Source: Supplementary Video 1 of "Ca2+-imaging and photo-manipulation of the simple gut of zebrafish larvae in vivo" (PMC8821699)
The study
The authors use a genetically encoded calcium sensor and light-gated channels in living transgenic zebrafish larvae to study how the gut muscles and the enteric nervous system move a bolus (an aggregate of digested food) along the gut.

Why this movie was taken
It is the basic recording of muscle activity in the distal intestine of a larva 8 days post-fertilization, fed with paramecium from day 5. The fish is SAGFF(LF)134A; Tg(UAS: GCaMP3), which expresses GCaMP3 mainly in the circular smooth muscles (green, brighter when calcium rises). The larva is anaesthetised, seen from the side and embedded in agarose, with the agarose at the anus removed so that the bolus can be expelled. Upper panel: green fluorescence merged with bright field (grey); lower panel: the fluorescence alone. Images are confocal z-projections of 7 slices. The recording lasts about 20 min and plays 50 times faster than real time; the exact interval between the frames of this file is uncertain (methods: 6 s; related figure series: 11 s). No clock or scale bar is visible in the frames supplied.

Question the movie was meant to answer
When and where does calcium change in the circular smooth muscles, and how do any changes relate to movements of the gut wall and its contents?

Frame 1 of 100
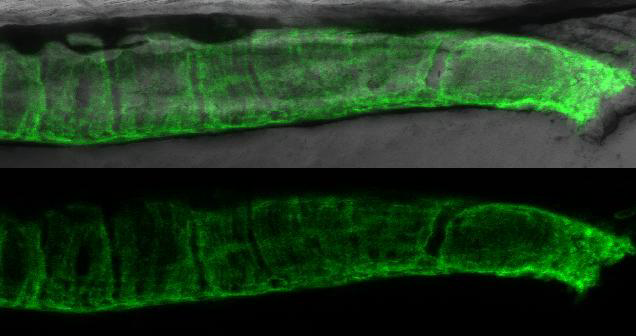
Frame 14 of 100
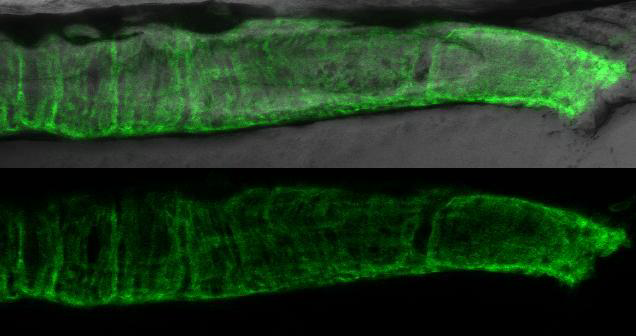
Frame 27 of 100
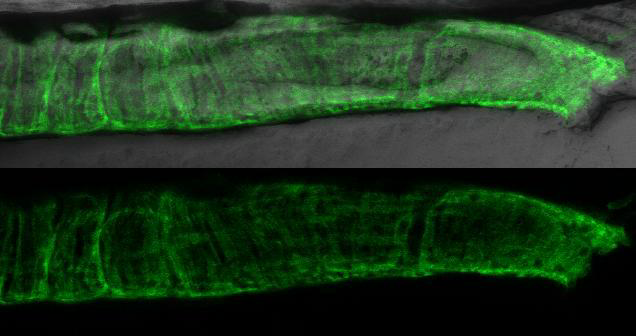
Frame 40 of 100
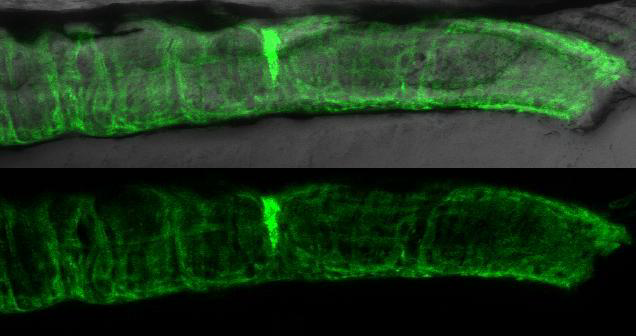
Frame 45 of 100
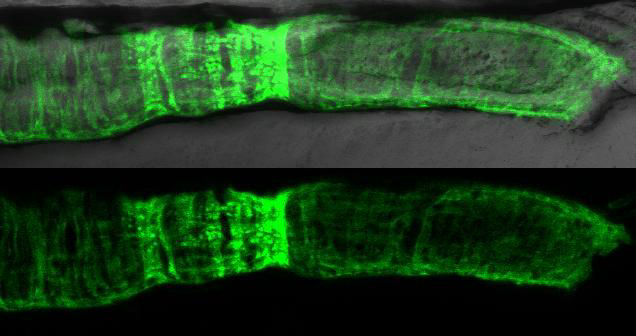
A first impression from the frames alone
GCaMP3 at the closed outlet declines slowly for many frames before the anus opens. The tapered anal end is the brightest region in frames 1-23, is clearly dimmer by frames 29-43, and is low, especially at the ventral lip, when granules stream out at frame 57. The notes treated this brightness as possibly tonic and the dim muscle ahead of the bolus as uninformative, but did not follow the trend. Signal around the terminal compartment partly recovers at frames 94-100, after the bolus has left, so simple photobleaching is not the whole account. A fall in tonic calcium in a sphincter-like region as contents approach would be a direct readout of relaxation ahead of the bolus, which in other guts is driven by inhibitory enteric neurons. The alternative is that the distending contents spread a constant number of fibres over a larger area or move them out of the imaged slices.

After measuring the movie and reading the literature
Fish gut outlet dims before it opens
In one young zebrafish, the calcium-sensor glow around the closed gut outlet faded by roughly a third to a half before waste came out, most steeply at the start of filming, and the recording cannot tell a fall in calcium from the outlet changing shape or moving out of focus.

This rests on one opening in one larva. The tests that would decide it (a calcium-insensitive reporter, a stack through the outlet's full width, frames before filming began, nerve block) cannot be run here, and the one timing test available went against a bolus-driven reflex.

Waste leaves a gut only if the outlet muscle lets go. Here the tapered anal end begins as the brightest part of the gut and fades until granules stream out near frame 57. Such brightness can fall because calcium falls, because the same muscle is spread thinner, because it bleaches, or because it leaves the imaged slices.

The segment just oral is a control. As contents enter, its wall grows about 25% taller and its mean falls, but signal summed across the gut barely changes: dilution only. At the outlet the summed signal falls 33-46% in 3 of 3 bands. In frames 12-31, with outline height nearly constant, those three bands lose 16-21% while the control at 440-520 px changes by less than 1%; the result holds without any mask. In-plane stretch and bleaching are therefore unlikely as whole explanations.

The time course is awkward for the story. The outlet fades fastest in the first 11 frames, 2-3% per frame, while the preparation shifts about 8 px, then slows; the extreme tip is flat in frames 45-57, just when contents press on it. That resembles settling after mounting or after agarose was removed at the anus. A strand beside the tip, which should be steady, brightens 35% in frames 12-31, so tilt or focus may contribute, although tip texture is stable to about frame 46.

Shape change is the main rival. A collapsed canal opening sideways could thin without altering its outline, and the already open control cannot test that. When contents escaped, the dorsal core of one band rose from 88 to 165 in three frames as the wall thickened; the extreme tip did not rebound. The late recovery is small and happens with a bolus still present.

I put a contributing calcium fall at 0.4 and a bolus-triggered reflex at 0.1. No inhibitory neuron or tone was measured.

The paper does not discuss this; its Fig 2d kymograph shows the fading edge unmarked, and Fig 6l-q concerns movement, not muscle calcium. Calcium-set sphincter tone is known in mouse and nitrergic sphincter relaxation in humans. What is left is a candidate fish case of a known kind.

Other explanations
Out-of-plane opening or unfolding of a thick collapsed canal (about 0.3 as the whole cause). For: thick grainy tip becomes thin; rebound at 565-585 on emptying; the oral control was already open and cannot test collapse. Against: dimming at constant outline height before the lumen at x>585 is seen to open.
Focus, tilt or sideways drift (about 0.2). For: 8-10 px shift in fr 1-20; steepest fade in the same frames and strand rising while the tip falls. Against: relative fluorescence texture at the tip 0.060-0.069 over fr 1-46, tip template score 0.96-0.98 over fr 8-36.
In-plane stretch as the whole cause (<0.05). For: explains the oral bands and the fast fluctuations. Against: integral falls 33-46% at the outlet.
Bleaching as the whole cause (about 0.05). For: decelerating curve, and bright calcium-bound sensor may bleach faster. Against: oral bands 440-520 change -5 to +1% after fr 12 under the same scan.
Recovery from mounting, agarose removal or light onset: compatible with a calcium fall but not with the bolus as its cause; the decelerating time course favours it over a bolus-triggered reflex.

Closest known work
Nearest opened: PMC4844698 (opened, passages): mouse internal anal sphincter tone is set by global cytosolic calcium, and drugs change both. Same: outlet muscle calcium tied to tone. Differs: mouse sphincter cells and tone under drugs and gene deletion, not a spontaneous opening seen live. What would be left as new is only a candidate live fall of outlet signal before opening in a larval fish.
PMC10844222 (opened, passages): mouse sphincter slices, calcium waves make basal tone, tone measured against calcium-free relaxation; no defecation.
PMC8450359 (opened, passages): human sphincter relaxation after colonic pressure waves via nitrergic nerves; pressure, not calcium.
PMC10245550 (opened, no match for relax or calcium; abstract): chick cloaca contracts when hindgut waves arrive; opposite sign.
PMC5974728 (abstract only): rat colorectum, ascending contraction and descending relaxation.
PMC8821699 (source, opened): contains the movie; does not describe the decline.

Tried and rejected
Outer dorsal-tip strip (14 px from mask edge) gave rising values (54 to 60 by fr 40-45, about 53 at fr 55-58), opposite to my reading; it sampled the dim mask margin, and peak core per column falls 161 to 88-101 (605-622).
My earlier statement that the strand was flat did not survive the tracked measurement.
Phase correlation of the myotome failed (jumps of 20-30 px), replaced by template tracking. Optical-flow points agree in direction (ventral lip 139 to about 79, dorsal tip 148 to 91) but were not relied on. Exponential fits gave no stable time constant; epoch slopes were used instead. Mask dependence was tested and rejected. Video 2 has no continuous outlet-muscle label.

